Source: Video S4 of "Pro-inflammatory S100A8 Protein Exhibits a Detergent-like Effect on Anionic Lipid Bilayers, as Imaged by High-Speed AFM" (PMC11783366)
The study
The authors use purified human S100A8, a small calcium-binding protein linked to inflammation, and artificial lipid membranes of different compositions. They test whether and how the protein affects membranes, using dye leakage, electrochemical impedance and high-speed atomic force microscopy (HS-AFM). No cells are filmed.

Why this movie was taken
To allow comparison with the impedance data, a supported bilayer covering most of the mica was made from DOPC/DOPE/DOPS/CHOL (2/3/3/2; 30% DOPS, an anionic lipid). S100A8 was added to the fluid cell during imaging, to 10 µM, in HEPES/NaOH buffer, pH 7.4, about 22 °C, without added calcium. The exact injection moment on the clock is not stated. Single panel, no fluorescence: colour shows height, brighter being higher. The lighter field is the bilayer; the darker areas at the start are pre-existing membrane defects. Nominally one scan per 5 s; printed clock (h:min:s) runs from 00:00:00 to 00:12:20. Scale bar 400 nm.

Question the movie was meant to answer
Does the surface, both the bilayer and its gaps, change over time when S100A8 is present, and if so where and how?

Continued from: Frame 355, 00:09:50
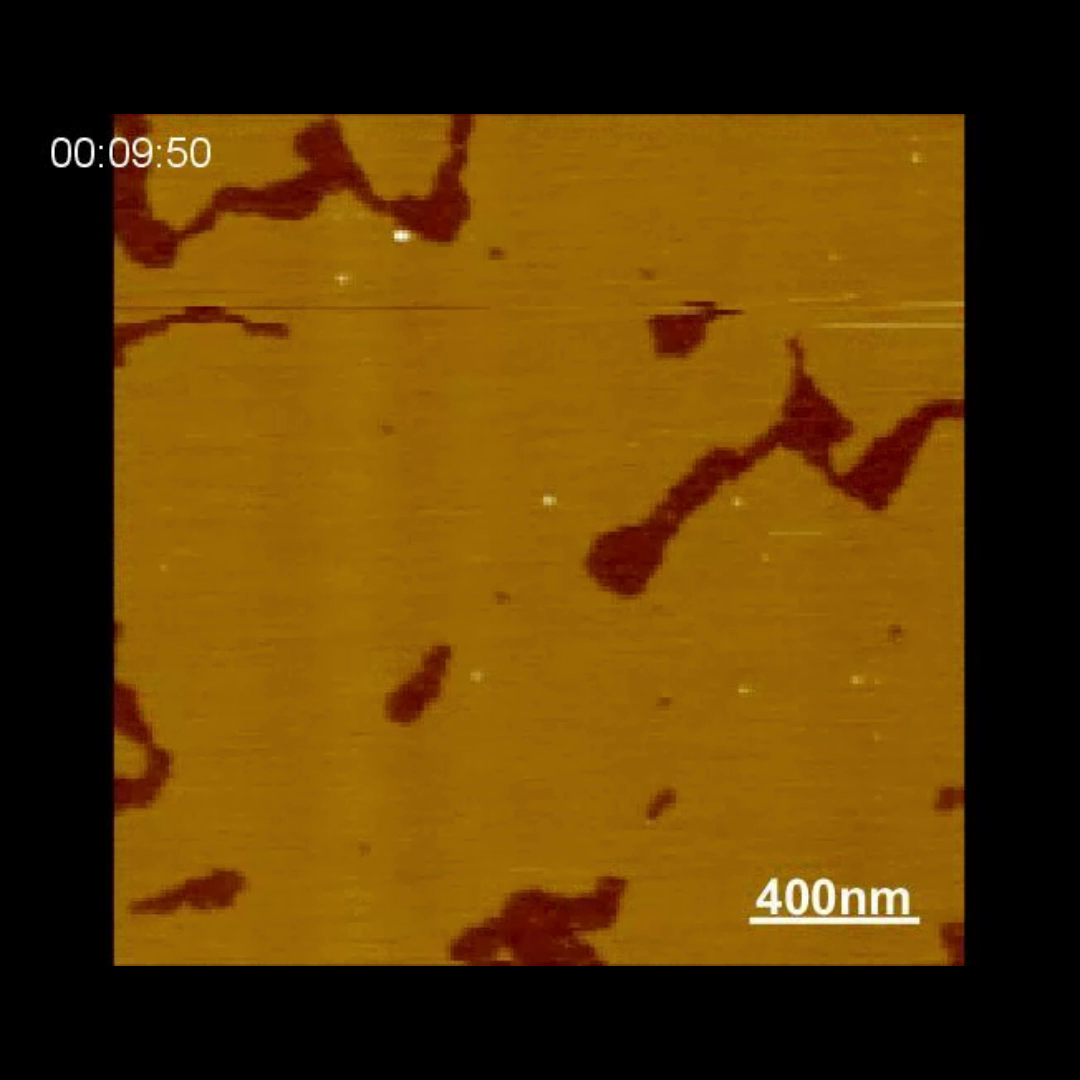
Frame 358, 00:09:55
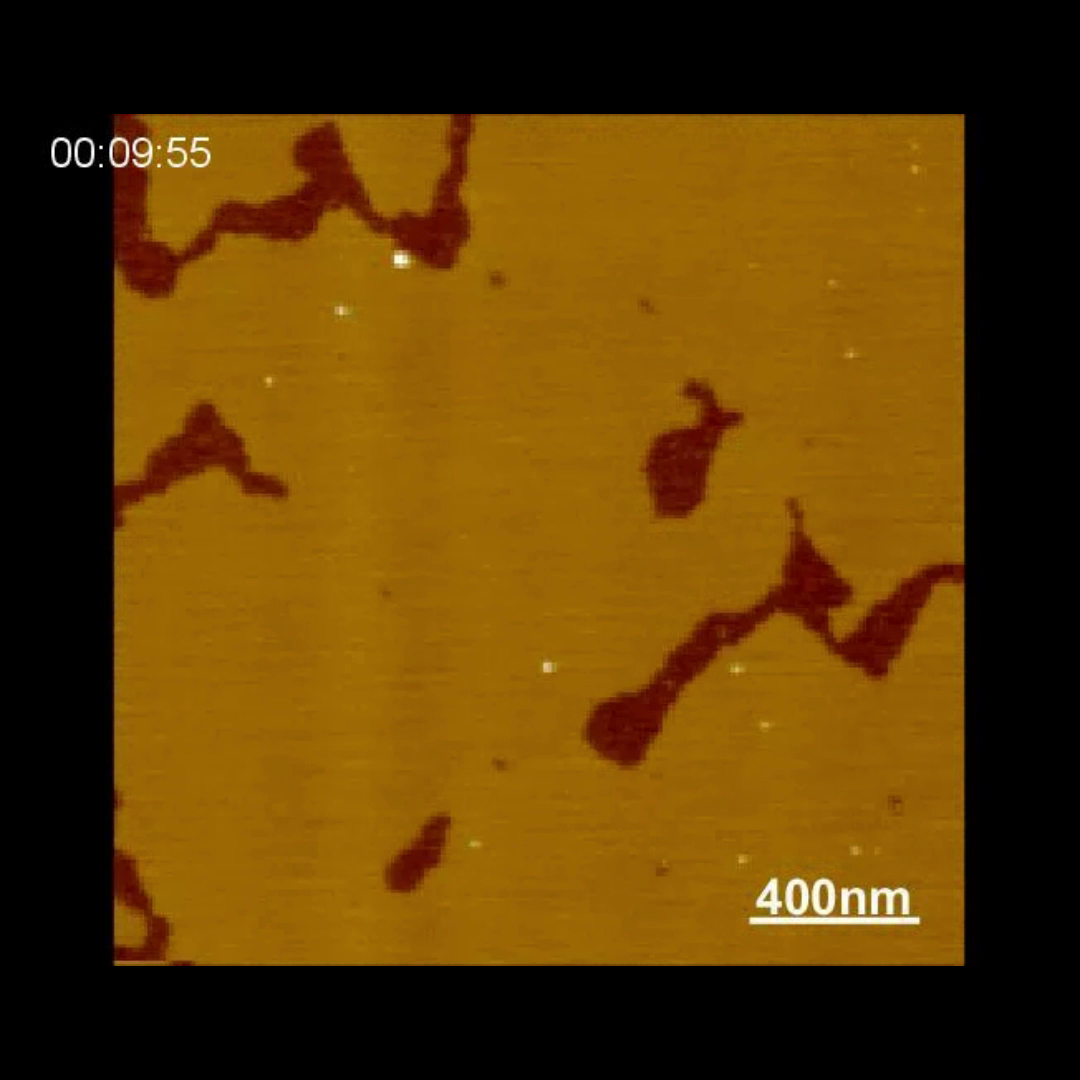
The bilayer has come through the disturbance unbroken, and the gap floors keep their new, higher level. The isolated and peaked gaps are whole again, with the hooked tip of the isolated gap still joined to its body, confirming that the missing strip was skipped rather than sealed. All features now share one offset of about 215 nm from where they lay at 00:09:40, so the sample has largely steadied. The branched gap has left the field.

In every gap the floor remains about a fifth closer to the membrane surface than before the disturbance, for a third scan running, and is mostly smooth, including the isolated gap where spots used to stand out. A uniform rise with fewer distinct spots fits molecules packed too closely to resolve on the mica, but a new tip force or a slightly blunter tip would look alike. The gap areas have not fallen, so lipid has not spread inward to produce it.

Sparse spots remain in the linked gap, among them the anchored particle above its rounded lobe. The DOPS-rich surface shows no coat. Specks in the retraced strip cannot be called new.

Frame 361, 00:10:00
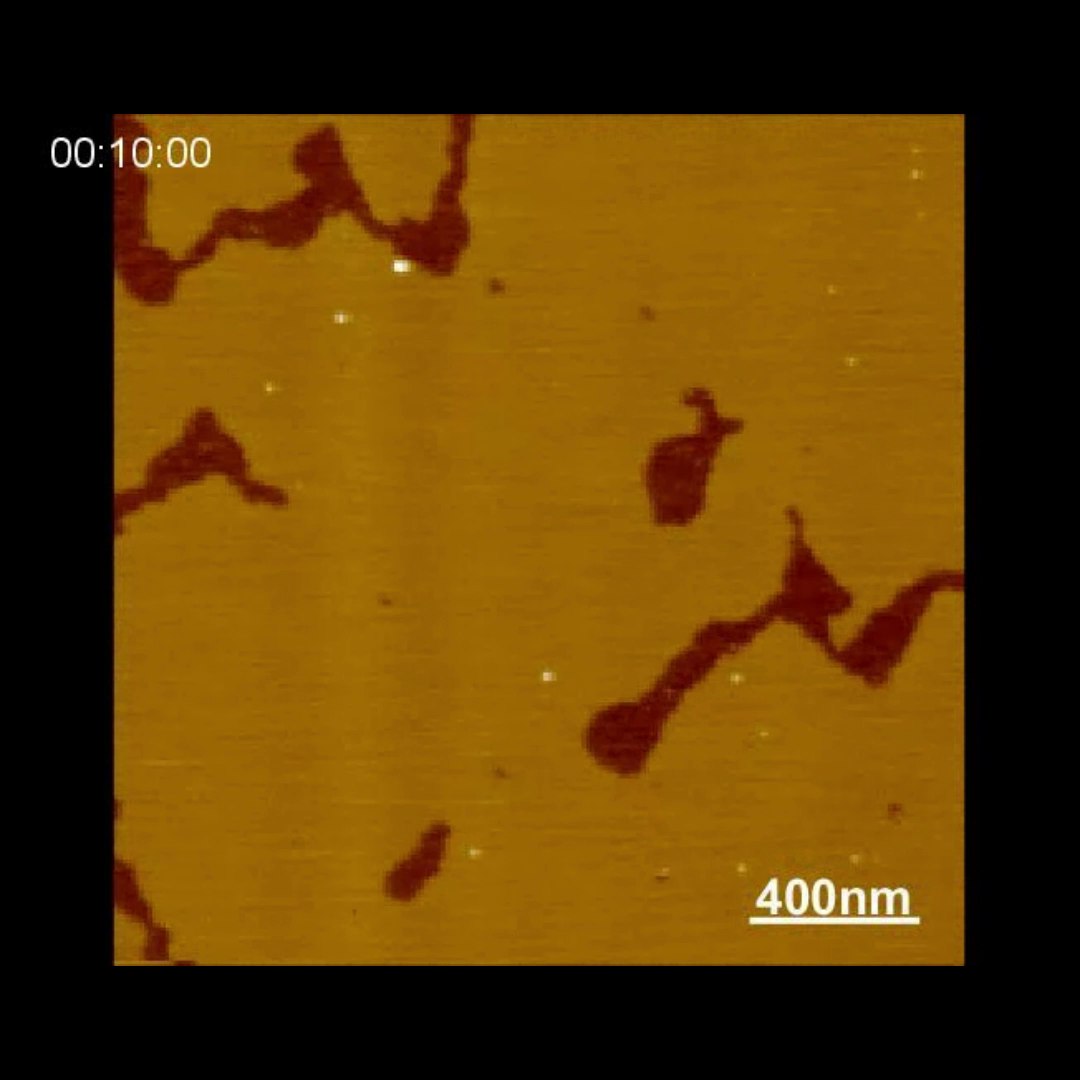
The bilayer has settled after the disturbance, and the mica floors stay at the raised level they reached at 00:09:45. The gaps are now about two-thirds as deep as they were at their deepest around 00:07:00, in every gap alike, with the bilayer level and the specks on it unchanged. Because the level has held for four scans, this is a lasting change and not flicker. It neither grows nor fades over these seconds, as expected for a partial S100A8 layer in balance with solution, but also for a single change in tip force.

The gaps moved together by only about 20 nm, consistent with residual drift, and kept their outlines and necks. The slight break where the scan begins recurs on the same lines, so it is probably a scanning artefact. There is no new large hole or coat on the DOPS-rich surface. One tiny pit near the small elongated gap seems to hold raised material, which a single scan cannot establish. The anchored particle above the rounded lobe remains faintly visible.

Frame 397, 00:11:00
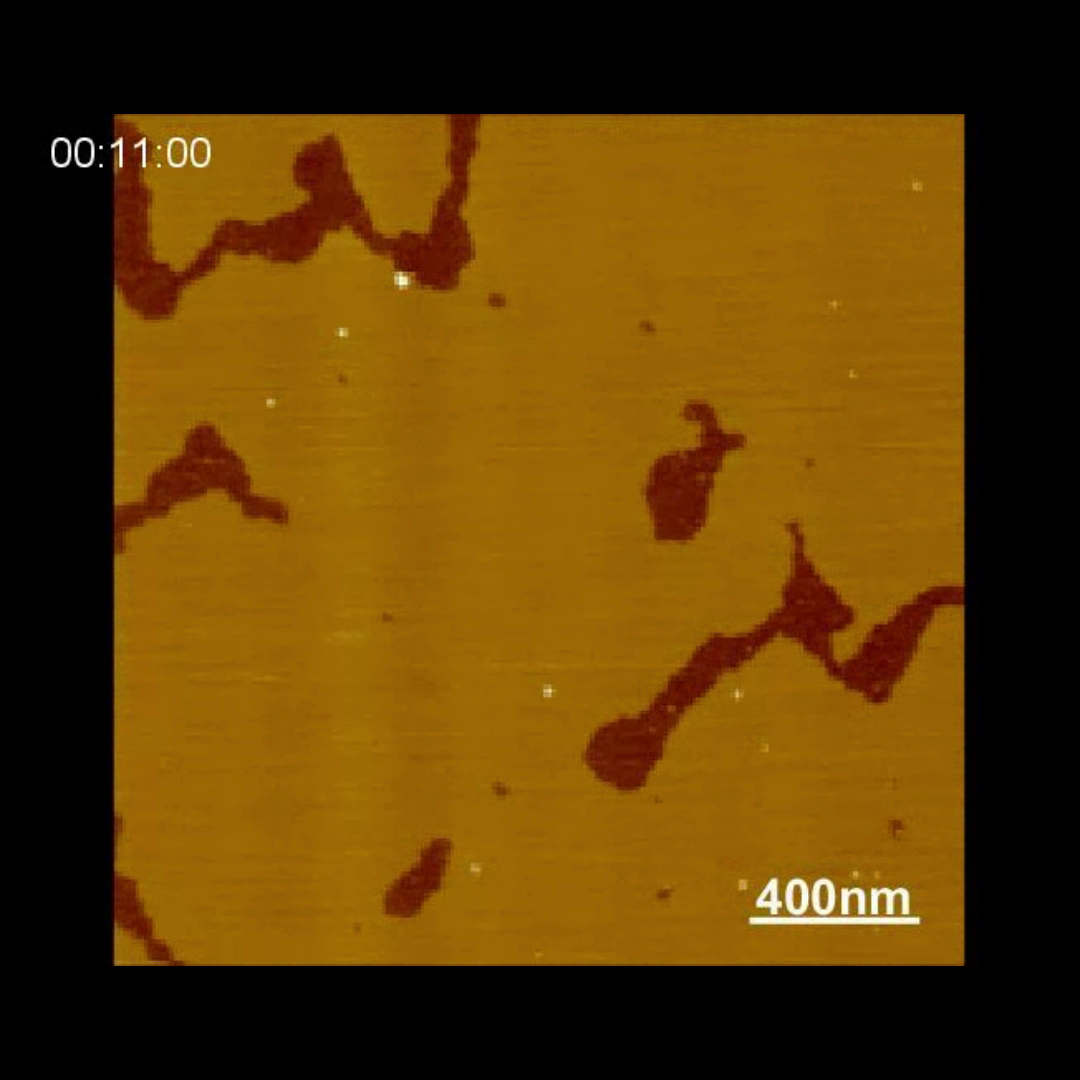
The exposed mica begins a second, slower rise while the bilayer stays intact. The gap floors hold their raised level from 00:10:00 to about 00:10:45, then climb over the next scans in all gaps, so that by 00:11:00 the gaps are a little over 60% of their greatest depth. This rise starts without any jolt, and the specks on the bilayer keep their height, so it is unlikely to be a display change or a sudden change in tip force. S100A8 adsorbing to mica from solution is the likeliest cause, as many separate floors rise together.

The membrane edges do not grow inward, so spreading lipid is not filling the gaps. Any further retreat is only a nanometre or two, too small to separate from sharper tracking. Residual drift carries everything only about 40 nm.

A tiny pit near an anchored speck by the uppermost gap is distinct from 00:10:30. It was already faintly traced before the 00:09:45 disturbance, so it is an old weak spot becoming clearer or deeper rather than a new hole. The raised material noted in the tiny pit near the small elongated gap did not last. The DOPS-rich surface still lacks a visible coat.

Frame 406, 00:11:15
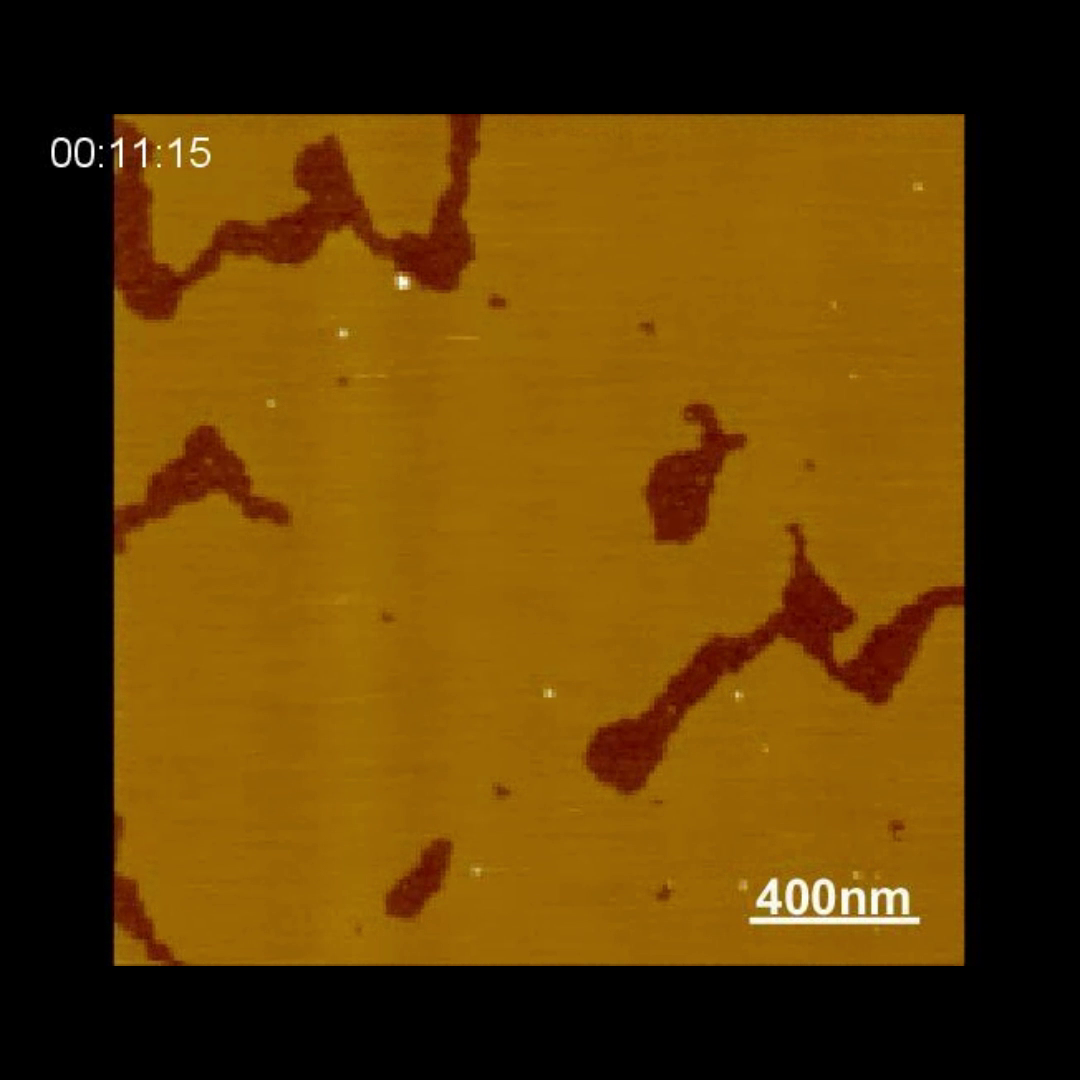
The layer on the exposed mica is holding and perhaps thickening slightly. After a small dip at 00:11:05 and 00:11:10 the gap floors are as high at 00:11:15 as at 00:11:00 or a little higher, and they never return to the level of a minute earlier. The rise is therefore slow, with scan-to-scan variation on top, as expected for S100A8 adsorbing and partly exchanging with solution. The floors look finely grainy across several gaps, which fits unresolved molecules, though scan noise would look similar. Spots in the isolated and peaked gaps still come and go, while the particle above the rounded lobe stays anchored.

The bilayer keeps its main outlines and necks. The tiny pit near the anchored speck persists and has grown more distinct, so it is a real defect. Short streaks on the DOPS-rich surface at 00:11:15 may be loose material touched by the tip; they do not show a bound coat.

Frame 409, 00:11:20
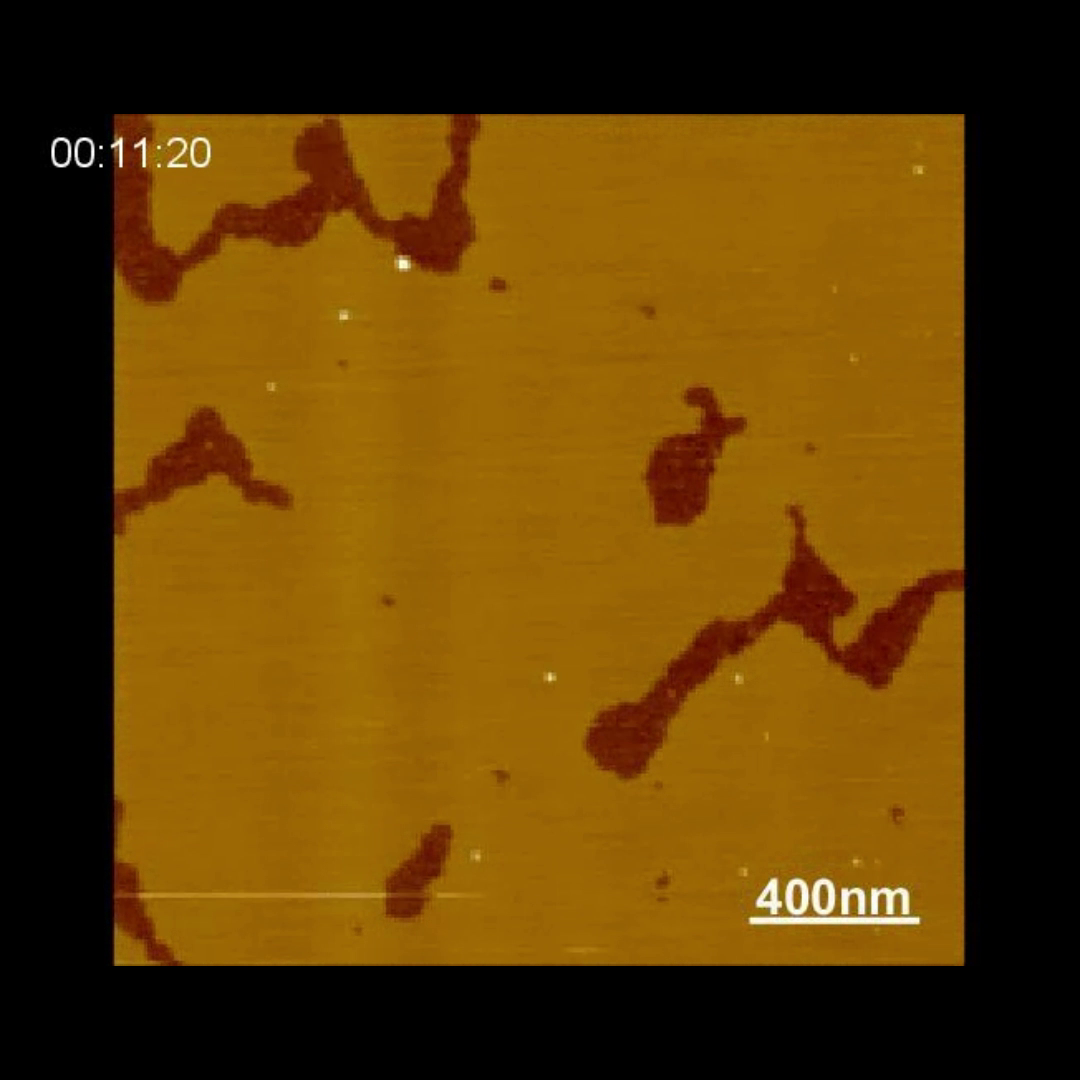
The mica layer goes on thickening by a small step, while the bilayer has been nudged rather than remodelled. The gap floors are slightly higher than at 00:11:15 in most gaps, continuing the slow climb, and stay finely grainy. One spot in the peaked gap keeps its place, so it may be briefly held protein or lipid.

The scan starts with features where they were at 00:11:15; then, at a streak early in the scan, the sample or tip jumps, and everything traced afterwards is shifted together by about 40 nm with its outlines kept. The jump made the tip retrace a strip of membrane, so the small elongated gap appears about 30 nm longer and the tiny pit level with the streak appears twice. Neither shows edge retreat or a new hole. The floor level does not step at this jump, so a mechanical nudge alone does not lift the floors.

The short streaks on the DOPS-rich surface have gone, consistent with loose material or tip noise rather than a bound coat.

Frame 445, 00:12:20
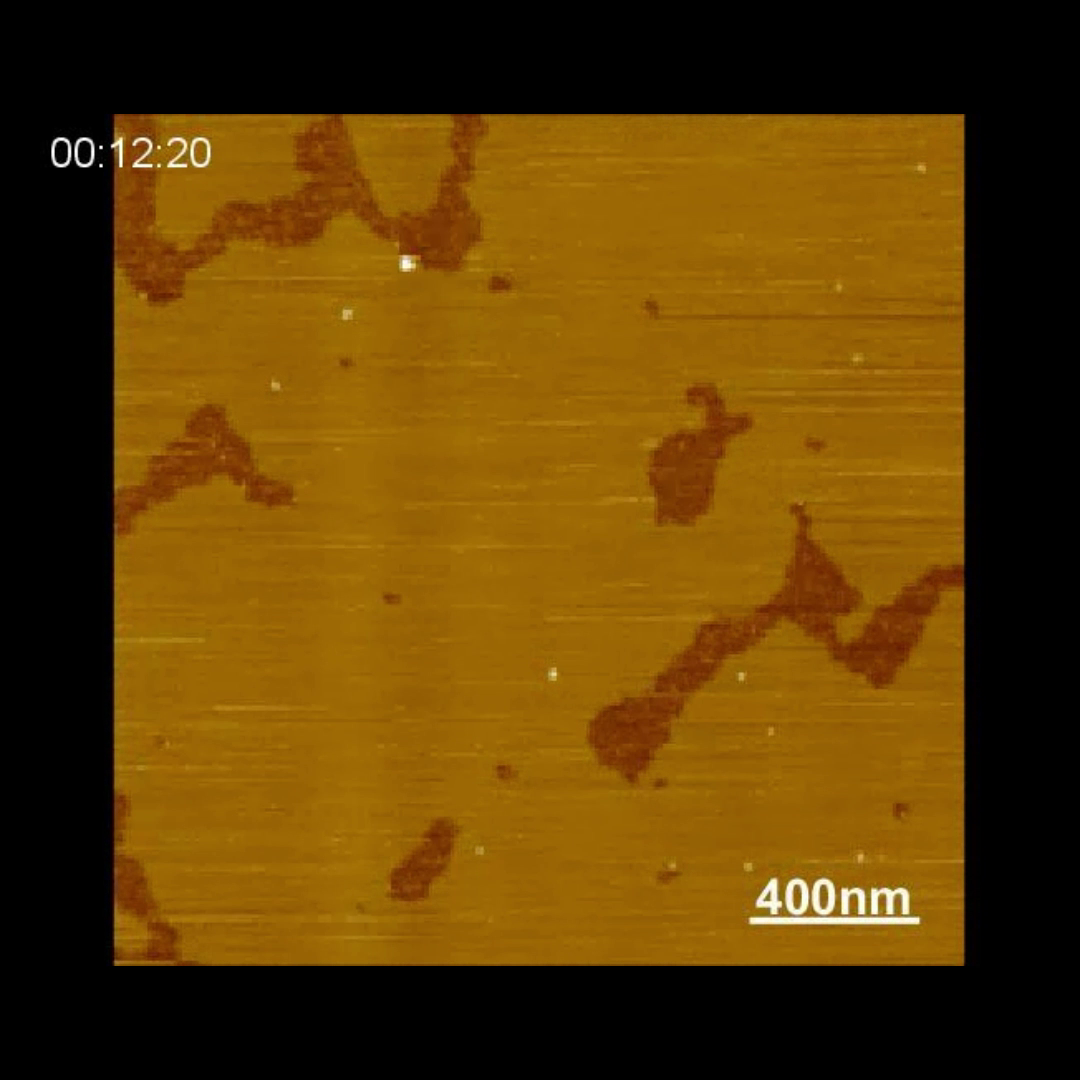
The exposed mica is filling steadily. The gap floors rise in every scan from 00:11:20 to 00:12:20, leaving the gaps only about a third as deep as they were at their deepest. All gaps rise together, wide lobes as well as narrow channels, with the linked gap lying slightly lower as it has since before the climb. S100A8 adsorbing from solution, at densities too high to resolve as single spots, is the likeliest cause. The rise follows the step at 00:09:45 and continues the slow climb that began about 00:10:50, so the layer built up over minutes. A steady gain over many scans is hard to explain by one change in tip force.

Specks on the bilayer stand as tall as before, so the display scale has not changed, and edges stay sharp until the last scan, so the tip still follows the relief. The edges do not grow inward: material is covering the floors rather than lipid resealing them. As the floor rises, the anchored particle above the rounded lobe loses contrast. The floors stay below the membrane, so filling is partial.

Streaks over the DOPS-rich surface become widespread only at 00:12:20. They could be mobile protein or tip instability. No stable coat or large hole appears.

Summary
The DOPC/DOPE/DOPS/cholesterol bilayer on mica changes in two ways. First its edges retreat. From about 00:00:30 to 00:07:30 the gaps widen steadily, by about a third in area after 00:01:45; edges recede by a median of 9 nm, and the thinnest necks roughly double in width. The retreat then nearly stops. Next the gap floors rise: slightly from about 00:08:40, by a step at 00:09:45 together with a large displacement of the sample, and continuously from about 00:10:50. At 00:12:20 the gaps are only about a third as deep as at their deepest, while specks on the bilayer keep their height. S100A8 adsorbing to mica as unresolved molecules probably explains the late rise. Filling remains partial, and no stable coat or large new hole forms on the membrane.

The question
Largely answered for where and how, not for cause. The surface changes at two sites. The bilayer loses lipid slowly at existing edges, and later the floors of all gaps rise toward the bilayer level without inward growth of the edges, which fits protein covering mica rather than lipid resealing. The flat DOPS-rich surface changes little. The clock probably starts at injection: in the three companion movies it starts at a disturbance after scans without a clock, and this movie opens on it with strong drift. The jolts at 00:07:50 and 00:09:45 are then weaker injection candidates. The movie does not identify the deposit and has no buffer-only control, so tip wear or sharpening could contribute to the widening and a change in tip force to the 00:09:45 step. It ends during filling.

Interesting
1. Edge erosion levels off before the mica starts to fill. Both could be S100A8, first loosening edge lipids and later covering the mica and perhaps shielding or pinning the edges. Confidence is moderate for the retreat, low for the link. Drift-corrected gap areas with buffer only, and with scanning paused, would separate protein from tip wear.

2. Material gathers on mica over minutes but forms no stable coat on the 30% DOPS bilayer. Free 10 µM protein could reach the surface within seconds, so slow filling suggests weak or cooperative binding. Both surfaces are negative, so charge alone may not set preference. A companion movie on DOPC/cholesterol shows the mica filling over a similar time and finally standing above the bilayer. Confidence is moderate. Varying DOPS, salt and calcium, with height histograms, would help.

3. Several tiny pits grow or become more distinct, some from the first minutes. This could be the same edge loss acting on small defects, which might matter for impedance, but sharper tracking could mimic it. Confidence is low to moderate. Pit areas with and without protein, alongside impedance, would test it.

